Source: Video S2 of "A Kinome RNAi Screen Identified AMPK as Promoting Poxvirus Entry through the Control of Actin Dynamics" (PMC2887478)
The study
The authors study host cell kinases in vaccinia virus infection, using Drosophila, mouse and human cells. Among other things they test whether AMPK, a kinase best known as an energy sensor, has any part in actin-dependent cell behaviour when no virus is present.

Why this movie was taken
It is the mutant half of a pair; Video S1 shows wild type cells treated the same way. The cells are mouse embryonic fibroblasts lacking both AMPK catalytic subunits (AMPKα1/AMPKα2 −/−), treated with 1 µM PMA, a drug used to stimulate actin-driven membrane ruffling and lamellipodia. No virus is added. Single panel, live DIC (transmitted light, greyscale), no fluorescent marker. Stated timing: one image every 10 s for 30 min. The file has about 471 distinct frames, more than that timing gives, so the real time per frame is unsure. When PMA was added relative to the first frame is not stated. No clock or scale bar is visible in the frames supplied. Identification rests on caption and file order; no label confirms the genotype.

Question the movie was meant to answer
How do the edges and shape of AMPKα-null cells behave over time in PMA, and is there any membrane ruffling?

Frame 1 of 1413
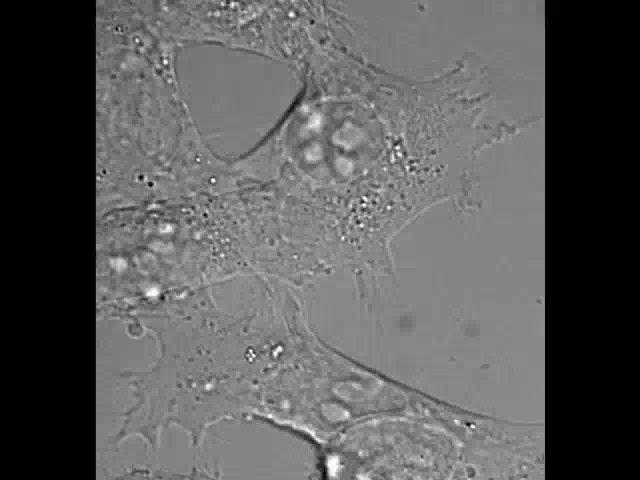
These mouse embryonic fibroblasts lie spread and flat, gripping the substrate through adhesions, with actin shaping their margins. In fibroblasts generally, branched actin assembled by Arp2/3 downstream of Rac pushes out broad lamellipodia, and sheets that lift and fold back become ruffles; myosin-driven contraction pulls the edge inward between adhesions. PMA mimics diacylglycerol and activates protein kinase C, which normally promotes ruffling. The cells should lack both AMPK catalytic subunits, so the movie asks whether that response survives without the kinase, with no virus involved.

At this moment the edges look more tensioned or withdrawn than protrusive. Smooth, concave arcs bound the cell-free gap beside the central nucleus and run along the lower cell, as expected where contractile cortex spans anchored points. The central cell's outer margin is ragged and carries thin projections, and the lower cell has scalloped edges ending in spikes; these are probably retraction fibres or filopodia. No broad, folded ruffle is obvious in DIC, though one still cannot exclude moving ones. The cells look intact, with large nuclei containing prominent nucleoli and granular organelles clustered nearby. Because the time of PMA addition is unknown, this may not be an untreated baseline.

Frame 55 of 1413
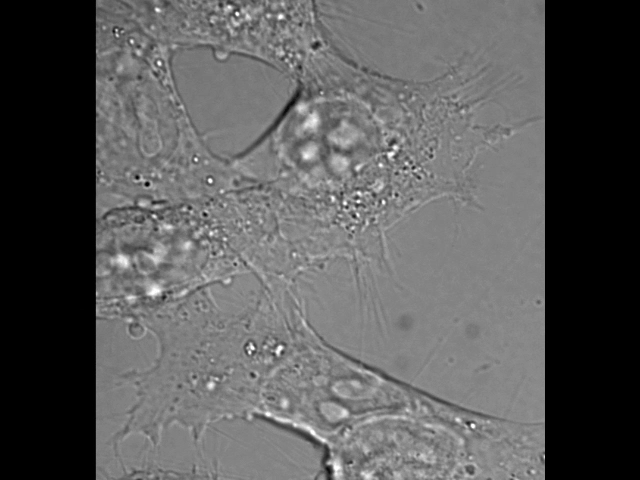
The central cell is slowly drawing in its margin, with contraction outweighing protrusion. Its outer edge and underside retreat toward the nucleus while straight, thin strands stay stretched across the ground it gave up, and the granular organelles shift inward too. This favours retraction fibres over filopodia for many of the earlier projections: membrane tethers left where adhesions still hold. The first frame's compression hid some fibres, so the edge's retreat is the safer evidence.

Small, smooth, round bulges also appear, first on the upper cell's margin facing the enclosed gap, then on the lower edge of the cell at the left. They are probably blebs, where pressure from actomyosin contraction lifts membrane off a weakened cortex, rather than sheets pushed out by branched actin.

The lower cell's taut arcs barely change. No margin forms a broad lamellipodium or folding ruffle, but this early stretch alone cannot tie that to AMPK loss.

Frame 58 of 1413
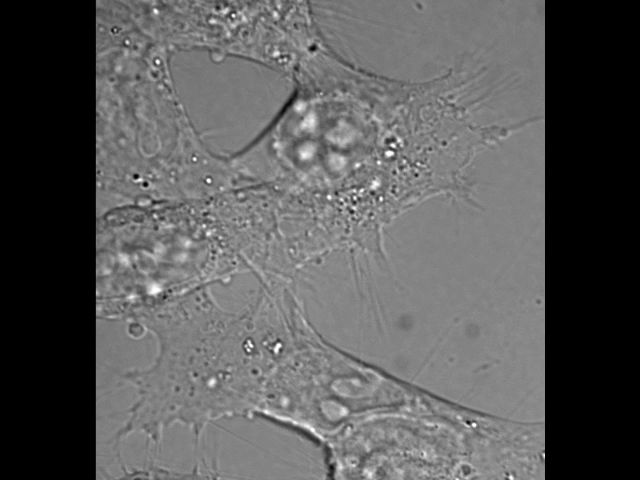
All the cells change position abruptly between two consecutive images, so this step is most likely a pause in the recording and not a sudden contraction. The central nucleus moves about as far as it did over a dozen earlier images, in the same direction, and the upper cell slides further still; the lower cell's nucleus and cytoplasm shift another way. Features attached to the substrate hardly move, which rules out a shift of the whole field. Each cell therefore seems to continue its own slow drift, unseen, during the gap. The central cell's long strands stay where they were while its underside withdraws a little, which supports reading them as anchored retraction fibres.

The wild-type movie has a similar break at almost the same image, so PMA was probably added here, although neither movie marks it. If so, the central cell's withdrawal began before the drug. The blebs on the upper and left-hand cells persist across the gap. No lamellipodium or folding ruffle appears.

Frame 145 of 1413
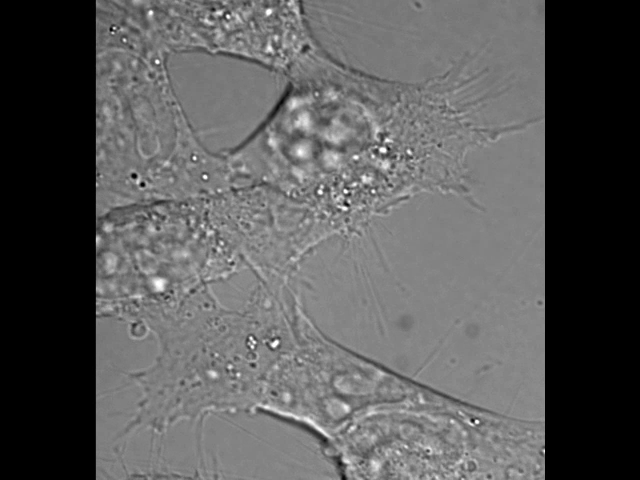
The central cell keeps withdrawing its underside at the same slow pace as before the break, so if PMA has just been added it has not yet changed this behaviour. The short projection that stuck out there at the start is drawn up, leaving a smoother edge, while the straight strands below stay fixed to the substrate with more of their length exposed. This strengthens the retraction-fibre reading. Granules gather more tightly beside the nucleus, which creeps further toward the left-hand cells along with the gap's rim.

The small blebs on the upper cell's margin and above the left-hand nucleus disappear. That fits the bleb cycle known from other cells, in which cortex re-forms inside the lifted membrane and is pulled back with it (PMC4632591).

The lower cell is not static: its nucleus moves away from the scalloped side about as far as the central nucleus moves, and its upper and lower arcs shift toward the bridge together. A rounded pouch, probably a fresh bleb, lifts off its edge beside the nucleus. Some tethers on its scalloped side run across to another cell's edge and not only to the substrate. A short crease on the central cell's lower margin does not travel as a ruffle.

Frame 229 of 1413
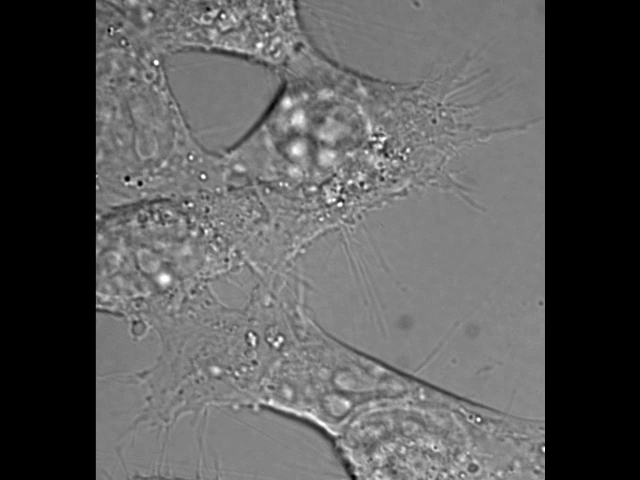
Contraction still dominates, and the central cell now gives up ground mainly at its outer margin. This edge draws in toward the nucleus while its long fibres keep their tips in place on the substrate, so adhesion persists at the tips as the cell body withdraws. The crease on its lower margin is drawn inward and flattens without travelling, so it was probably slack membrane taken up by retraction rather than a ruffle.

The nucleus, its granules and the gap rim creep the same way as granules in the left-hand cells, suggesting tension shared across contacts, though independent movement is possible. The lower cell's scalloped side retreats further between lengthening tethers, and its bumpy edge beside the nucleus recedes and smooths, as expected if cortical tension takes up the slack.

The round body below the left-hand cell barely changes; its persistence makes a trapped vesicle or stalled bleb more likely than an actively cycling bleb. No lamellipodium or travelling ruffle appears, but only the wild-type comparison can link this to AMPK.

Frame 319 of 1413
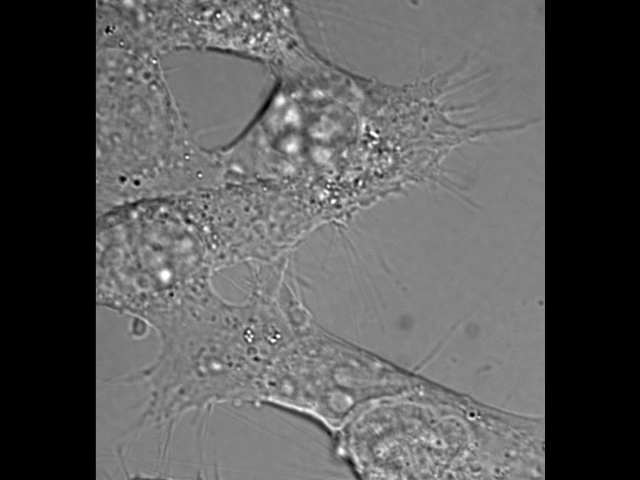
The bridge of cytoplasm joining the central, left-hand and lower cells is thinning and parting. The opening beside the left-hand nucleus, outlined since the start, becomes more sharply bounded and its crossing strands clearer, while the bridge to its right narrows to a few stretched strands. Contraction probably pulls the cell bodies apart faster than protrusion can refill the space, leaving membrane tethers where attachments hold. A slight late focus change accounts for much of the sharper rim, but the narrowing bridge is real withdrawal.

The central nucleus and gap rim keep creeping toward the left-hand cells, and the central cell's outer margin draws up into the roots of its fixed fibres. The lower cell continues to slide toward the bridge as a body, its upper and lower arcs moving the same way. Small rounded bulges appear beside its nucleus and near the bridge. They resemble fresh blebs, so pressure on the cortex probably persists where the edge had smoothed.

Activity at the edges continues, then, but as retraction and blebbing; no broad lamellipodium or travelling ruffle forms.

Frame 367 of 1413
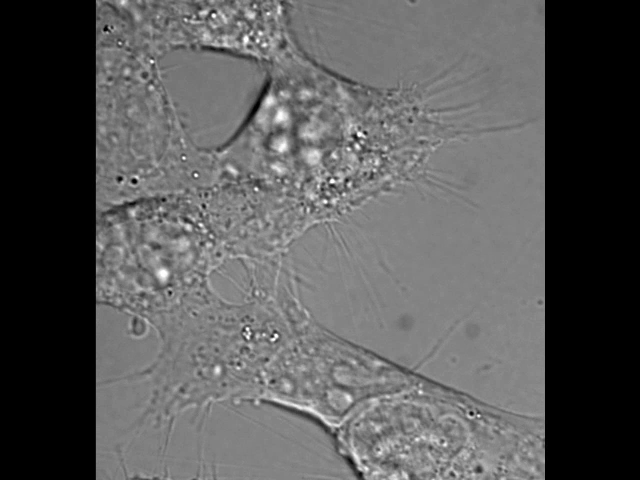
The central cell's slow creep turns into a rapid withdrawal early in this interval. Its nucleus now moves about three times faster than before and its outer margin almost four times faster, both toward the left-hand cells, which shift much less. Either contractile pull has risen or adhesions at the outer end have begun to give way; DIC cannot separate the two. The enclosed gap narrows from the central cell's side. The fibres gain exposed length with their distal ends still held on the substrate, and the irregular lower margin smooths, suggesting that slack membrane is being taken up.

The connection to the lower cell persists as fine strands, while the opening beside it enlarges slightly along its upper rim. The rounded swelling at the base of the bridge slims, and the bulges beside the lower cell's nucleus shrink against the edge. That favours transient blebs near the nucleus, although the bridge swelling may simply have been slack membrane stretched out. The lower cell's slide toward the bridge nearly stops, so the surge belongs to the central cell. No broad lamellipodium or travelling ruffle forms.

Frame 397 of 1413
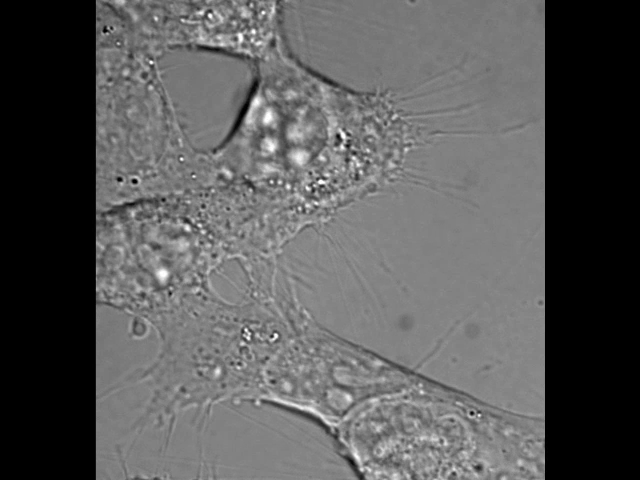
The central cell's withdrawal reaches its greatest speed: its nucleus moves about six times, and its outer margin about eight times, faster than during the early creep. The margin draws in about twice as far as the nucleus and the granules between them travel an intermediate distance, so the cell shortens as it moves and its cytoplasm compacts toward the cell body. Myosin contraction pulling on a weakly held outer end would produce this gradient, and so would elastic recoil after adhesions release. The fibres lengthen as their roots withdraw while their far tips stay put, so adhesion survives only at scattered points there. The nuclear outline sharpens on that side, perhaps because the cell is rounding up and thickening, though a focus change could contribute.

The upper cell's neighbouring edge and the upper part of the gap rim move the same way, while the left-hand and lower cells hardly shift; the gap narrows further. Bridge strands lean with the central cell, and the bulges at their base flatten. A thicker band with a small knob forms along the central cell's lower margin, probably bunched membrane or cortex, since it neither advances nor travels as a ruffle would.

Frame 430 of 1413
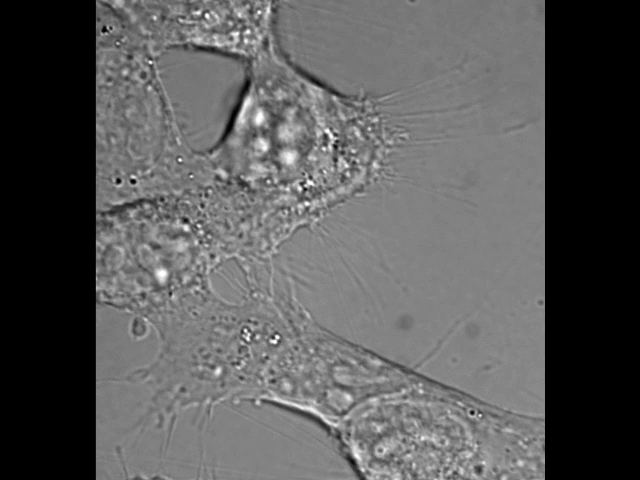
The central cell keeps shortening, but its withdrawal has passed its peak and begins to slow. The outer margin again retreats roughly twice as far as the nucleus, with the granules between them intermediate, so the cytoplasm is still compacting. A surge that builds over many images and then decays smoothly suggests adhesions yielding in succession under tension, or a broad pulse of contraction, more than one abrupt break. Most fibre tips hold their places while newly exposed lengths appear behind the margin.

The small knob on the central cell's lower margin merges into a smoother, broader band that moves inward with the cell. This supports bunched cortex or membrane over a ruffle, though DIC cannot show actin. The neck to the upper cell and the gap rim are dragged along, while the left-hand cells barely move.

One tether on the lower cell's scalloped side now lies at a different angle, so it may have lost an anchor or may be a mobile filopodium; its body otherwise holds still. No lamellipodium or travelling ruffle appears.

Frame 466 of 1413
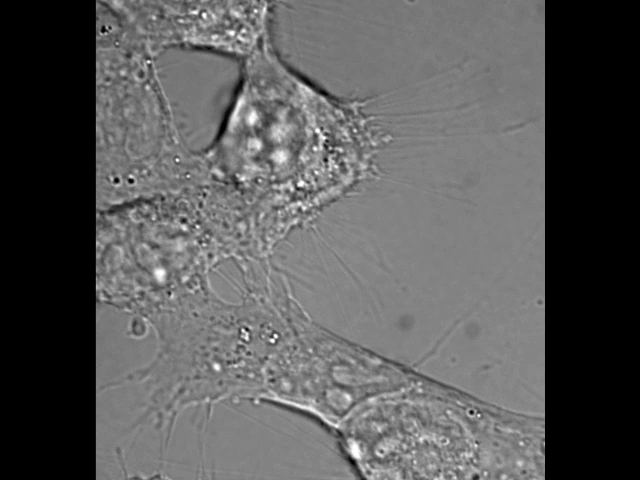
The central cell goes on contracting at a falling speed, with the same pattern of compaction as before. The outer margin retreats nearly twice as far as the nucleus and the granules move a little farther than the nucleus, so the thin periphery still takes up most of the shortening. An unchanged pattern at a declining rate is what one would expect if the same tension were working against a stiffening, thickening cell body. Newly exposed fibre lengths with stationary far ends still fit retraction, and the thick lower band simply rides inward.

The upper cell's neck leans with this movement, and the left-hand cells shift only slightly. On the bridge's outer side, membrane narrows into a kinked strand, probably under tension from the withdrawing cell.

The lower cell develops a compact swelling at its edge beside the nucleus, gradually and then lastingly within this interval; a bleb or local cortical thickening could explain it. One of its side tethers swings to a new angle, suggesting a changed anchor or a mobile filopodium. No lamellipodium or travelling ruffle forms.

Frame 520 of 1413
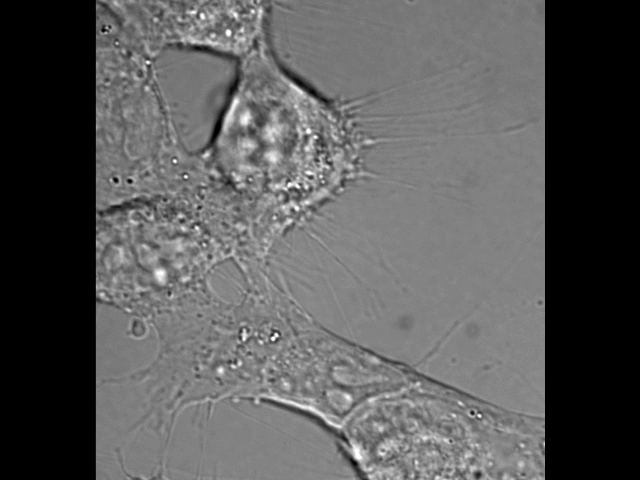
The central cell keeps contracting, but more slowly: nucleus and outer margin now move at little more than half their speed of the previous interval. The margin still retreats about twice as far as the nucleus, with the granules between, so compaction of the thin, weakly held periphery continues as the surge dies away. The margin breaks up into short points, each the root of a lengthening fibre whose far end stays fixed, so the scattered distal attachments still resist the pull. The thick lower band shortens and becomes bumpy, probably because the slack cortex is folding up in place.

On the bridge to the lower cell, the kinked outer strand straightens and draws closer to its neighbours, and the opening's upper corner sharpens, both consistent with rising tension.

The lower cell's swelling beside its nucleus diminishes, favouring a bleb over lasting cortical thickening, while its scalloped side withdraws between longer tethers. No lamellipodium or travelling ruffle forms.

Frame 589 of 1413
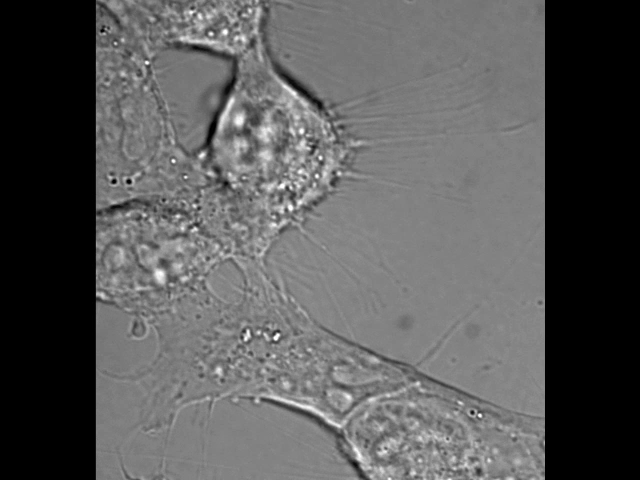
The central cell continues to compact lengthwise as its withdrawal slows further. Its outer margin still draws in at least twice as far as the nucleus, with the granules intermediate, so the peripheral cytoplasm is not yet fully packed and the cell body is not simply being hauled along. The margin rounds into a smoother curve against the granules, while its fibres still lengthen from their roots and their tips stay fixed.

Toward the bridge, the lower flank withdraws into a taut concave arc, leaving one prominent fibre at its corner, on which a small bead appears; bridge strands persist.

The lower cell also retracts at its left end. Ragged membrane beneath the round body becomes a smooth arc, and webbing between side tethers recedes into a bowed strand. Late in the interval a small membrane fold appears at that end, between the tether roots. It is the most ruffle-like structure so far, but it stays narrow and in place. The rest fits slack edges tightening between anchors; no broad lamellipodium or travelling ruffle forms.

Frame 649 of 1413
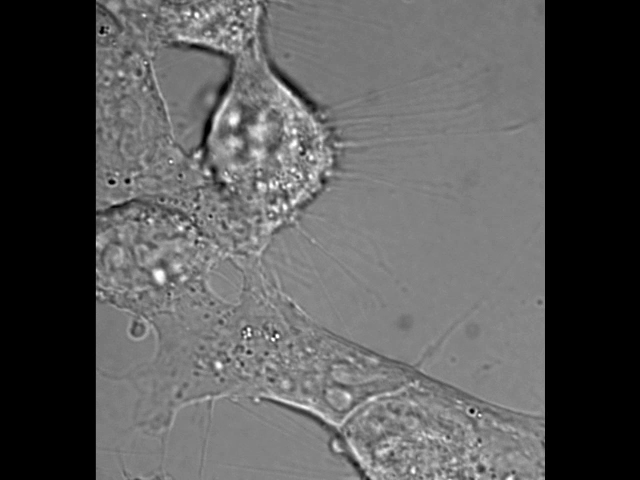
The central cell keeps compacting along its length while its body creeps toward the left-hand cells, at almost the same modest pace as before. Its outer margin again withdraws about twice as far as the nucleus, with the neighbouring granules intermediate. The gap-side edge keeps pace with the nucleus, as if the body is pulled along behind it. The fibres gain length at their roots while their far ends stay fixed, so a few distal attachments still hold.

A small, smooth, round bulge emerges and persists on the lower edge next to the large nucleus, where earlier swellings came and went. A bleb driven by recurring cortical pressure is the likeliest explanation. The small fold at the lower cell's left end lengthens slightly, then becomes a broader, blurred lip without moving across the cell, so it does not behave as a travelling ruffle; a slight focus change contributes to the blur. The bowed strand among the side tethers becomes faint at the same time. The edges remain active through retraction and probable blebbing, without a broad lamellipodium.

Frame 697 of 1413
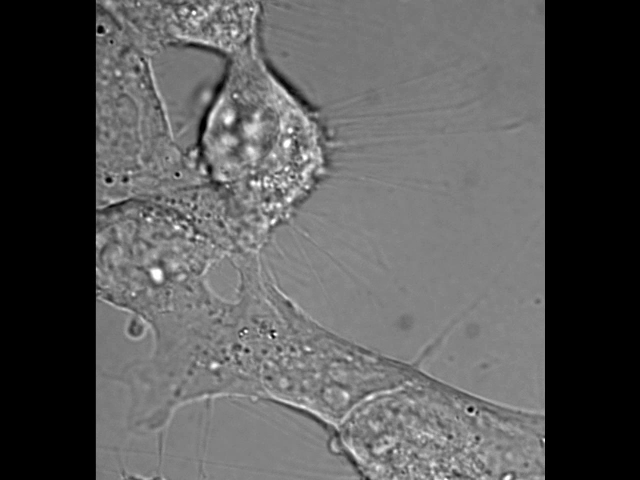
The central cell continues its slow withdrawal toward the left-hand cells, still shortening as it goes. Its outer margin moves about one and a half times as far as the nucleus, with the granules between. A focus change in this interval also displaces the image of every cell slightly the same way, which makes the movement look more unit-like than it is; against the neighbours, the shortening is clear. Most fibres on the vacated ground keep their directions, with their roots still withdrawing.

The lower cell's scalloped left side slackens its grip: the angular corner at a tether root draws back into a smooth, continuous arc, leaving a thickened lip at its far end. This fits cortical tension straightening the edge between fewer anchors.

The bulge beside the large nucleus persists at nearly the same size, which is less typical of a quickly cycling bleb. The focus change sharpens the nuclear outline and alters granule contrast. No lamellipodium or travelling ruffle forms.

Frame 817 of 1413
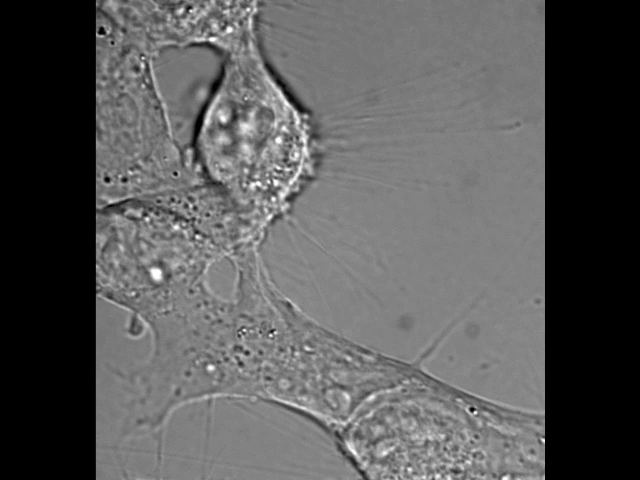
The central cell goes on compacting lengthwise, at about half its previous pace, and now seems to be rounding up. Its outer margin retreats about one and a half times as far as the nucleus. A smooth, continuous rim forms first along the lower flank and then extends up the outer side, enclosing the granules. This fits a contracting body becoming thicker and steeper-edged, though DIC cannot show whether cortical actin is enriched there and the changed focus may sharpen the rim. Small knobs remain outside the rim at the roots of the fibres, probably folded membrane or small blebs left as the body pulls away; the longest fibre keeps its far tip in place.

The bulge beside the lower cell's large nucleus shrinks into the edge and is gone, so despite its long persistence it was probably a slowly retracted bleb. The neighbouring edge recedes slightly, while the bridge and main arcs hold. The lower cell's thickened left lip thins or withdraws, although focus may contribute. No lamellipodium or travelling ruffle forms.

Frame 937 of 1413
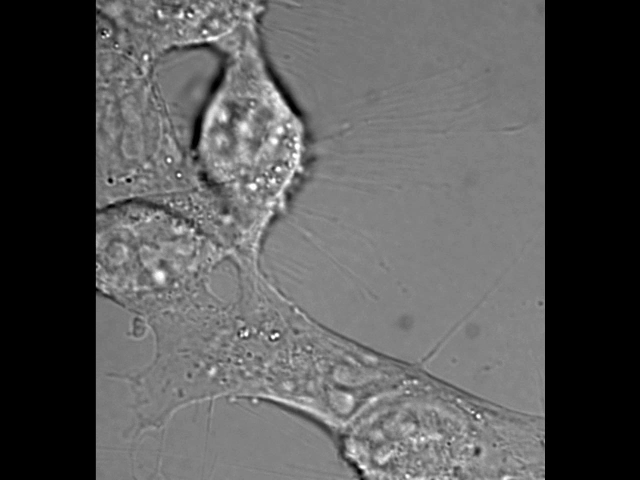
The central cell goes on contracting at a slowly falling pace. A refocus shifts the image of all the cells slightly the opposite way, so nucleus and margin seem almost to stop; against the left-hand cells, both still creep inward, the margin farther than the nucleus. Granules now crowd against the outer rim as the space between them and the margin closes. The lower flank straightens into a taut, concave neck continuous with the bridge, whose separate outer strands draw together into one smooth arc, as expected for an edge under tension between two cells.

Knobs persist at the fibre roots, and the long fibres stay in place on the substrate. On one fibre near the margin a short bright segment gathers into a bead that drifts back toward the cell, so some fibre membrane is probably being retrieved.

The lower cell's edge beside its large nucleus becomes bumpy again, perhaps from small blebs or folded cortex. The focus shift probably explains the inverted granule contrast and the seemingly longer tether on its upper side, so neither shows new growth. No lamellipodium or travelling ruffle forms.

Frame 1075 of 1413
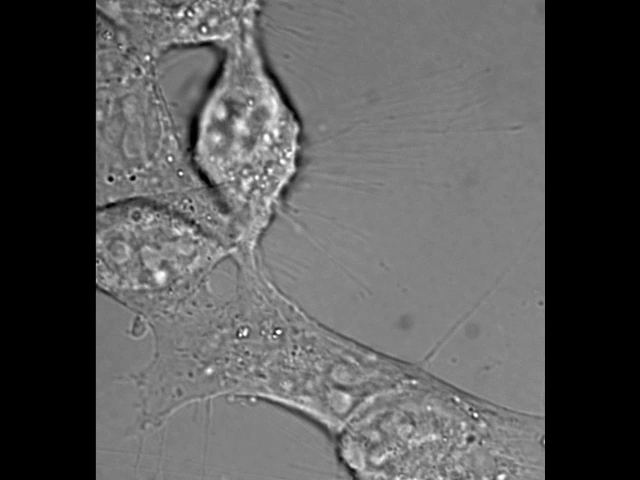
The central cell's movement has slowed further, and nucleus and outer margin now creep inward together by about equal small distances, so lengthwise compaction has nearly ended. Most knobs at the fibre roots are absorbed into a more angular edge. On the opposite side, the dark border facing the left-hand cells lengthens progressively into a continuous line toward the bridge. That fits a thickening body rising above its flatter neighbours, though focus may add contrast and DIC cannot show whether the contact is breaking. The granules spread back into the cytoplasm below the nucleus, so their crowding against the rim was temporary.

The bead on the fibre continues toward the cell and blurs as it leaves focus, while the long fibres and their tips stay put.

At the lower cell's left end, the looped membrane between the tethers withdraws, leaving nearly straight strands. Its nucleus begins to slide back toward the scalloped side, and the bumpy edge beside it becomes a smoother bulge, so displacement of the nucleus probably shapes this edge. There is no lamellipodium or travelling ruffle.

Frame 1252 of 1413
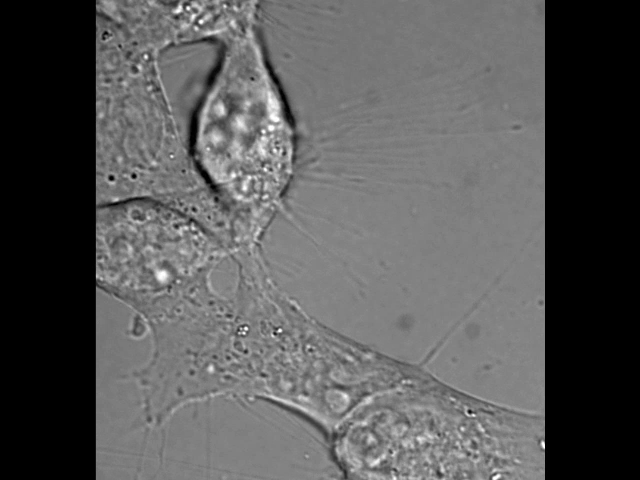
The central cell is nearing a stable, compact shape as contraction fades. Its outer margin gains slightly more ground early in this interval and then almost stops, while the nucleus barely moves. The remaining angular points and knobs smooth into a teardrop outline, as expected when cortical tension takes up slack membrane. Granules gather below and beside the nucleus as the thick body rounds off above a flatter neck to the bridge. The dark border toward that neck shortens again, so its earlier lengthening did not mark lasting separation from the left-hand cells.

The longest fibre still holds its distal tip, so the stalled margin remains tethered. The left-hand cell's gap-facing edge becomes a single straight line, perhaps through tightening, although a focus change also alters granule contrast.

The lower cell's nucleus keeps sliding back toward the scalloped side, and the edge beside it moves outward with it and smooths. The edge is therefore probably pushed or carried by the nucleus and not extended by branched actin. Its tethered left corner narrows. This modest local shift is not a broad lamellipodium, and no travelling ruffle appears.

